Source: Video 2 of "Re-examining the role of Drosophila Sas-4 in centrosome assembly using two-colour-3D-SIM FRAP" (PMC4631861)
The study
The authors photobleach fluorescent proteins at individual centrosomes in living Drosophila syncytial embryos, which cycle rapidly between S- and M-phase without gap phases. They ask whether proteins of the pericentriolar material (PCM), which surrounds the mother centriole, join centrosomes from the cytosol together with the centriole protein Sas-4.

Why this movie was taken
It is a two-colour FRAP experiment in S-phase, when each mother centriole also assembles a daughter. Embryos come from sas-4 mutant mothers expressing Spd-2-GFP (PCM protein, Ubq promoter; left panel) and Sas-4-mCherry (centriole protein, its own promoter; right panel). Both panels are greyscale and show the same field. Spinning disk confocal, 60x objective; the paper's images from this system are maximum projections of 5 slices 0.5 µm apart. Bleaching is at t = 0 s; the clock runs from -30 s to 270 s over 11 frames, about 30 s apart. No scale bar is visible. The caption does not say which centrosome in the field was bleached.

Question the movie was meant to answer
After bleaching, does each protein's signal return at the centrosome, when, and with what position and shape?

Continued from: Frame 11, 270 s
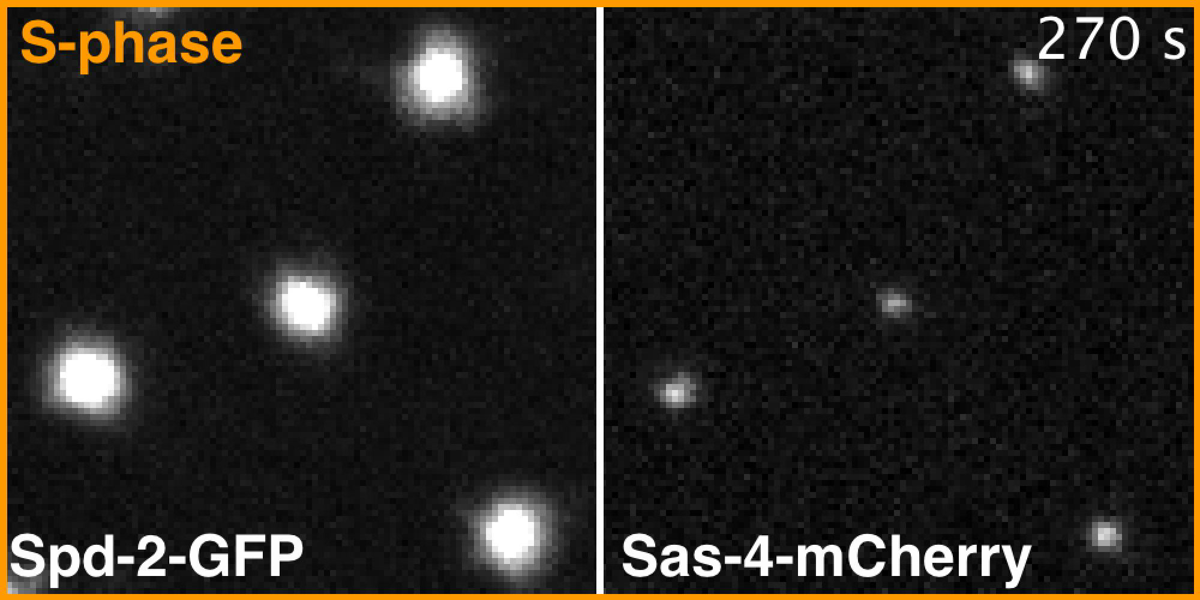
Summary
In this shared embryonic cytoplasm, each centrosome has a centriole core containing Sas-4, surrounded by PCM that is continually supplied with Spd-2. At −30 s both proteins were present, with Spd-2 in a broad body and Sas-4 in a small spot. At 0 s one centrosome lost nearly all fluorescence in both channels, while its neighbour kept both.

New Spd-2 formed a compact spot by 30 s, little more than half as wide as the original body, then brightened and widened. The body was close to its pre-bleach size by 150 s, paused at 180 s, and grew again to exceed that size by 240 s. The outer PCM filled later than the centre, as expected for loading near the mother centriole followed by outward spread [PMC4175739].

Sas-4 was a very faint smudge at 30 s and a compact spot at 60 s. It then rose gradually, with a visible step at 210 s: about a quarter to a third of its pre-bleach signal at 60 s, half at 150–180 s and about 70% at 270 s. It stayed compact throughout.

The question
Largely answered for timing and shape. Both signals return at the bleached centrosome and keep increasing. Spd-2 is clear by 30 s and grows from a central spot into a broad body. Sas-4 is faint at 30 s, clear by 60 s, and returns substantially but not completely as a compact point near the Spd-2 centre. Their different extent and shape argue against the two accumulating as one fixed complex, but do not exclude delivery together followed by separation. A companion movie of the same study speaks more directly to that: after bleaching in M-phase, Spd-2 returned for about five minutes with almost no Sas-4, which appeared only in the following S-phase.

Relative rates are uncertain because mCherry is dim and Spd-2 saturates. Other work finds that in S-phase Sas-4 joins the growing daughter and not the mother [PMC8767211], and the gradual, compact Sas-4 recovery fits this. Here the offset of Sas-4 from Spd-2 also occurred at unbleached centrosomes, so this movie alone cannot show which centriole it enters.

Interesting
1. The upper, unbleached centrosome's Spd-2 signal rises by at least half from −30 to 270 s, while its Sas-4 gains much less. The PCM is probably growing, so Spd-2 recovery would combine exchange with net growth; other work shows centrosomal Spd-2 rising until mid-to-late S-phase [PMC9156973]. Fairly sure; focus could contribute. Test: unsaturated total intensity of unbleached centrosomes through S-phase.

2. The distance between the bleached centrosome and the upper one grows by nearly 30%, while the left one, once fully in view, comes about a fifth closer from 120 to 270 s. A pair may be separating around its nucleus, or nuclei may be shifting. The movement is clear, its cause a guess. Test: label nuclei and microtubules, track in 3D, and inhibit motors such as dynein.

3. Outer Spd-2 forms faint projections and wisps. Some persist on one side for a minute or more, as on the upper centrosome from 180 to 270 s, and the bleached centrosome regains one only from 180 s, after its outer PCM has begun to refill. Microtubules or flow may deform a loosely held periphery. Fairly sure of the shapes, less of the cause. Test: image microtubules at faster intervals, then depolymerise them.

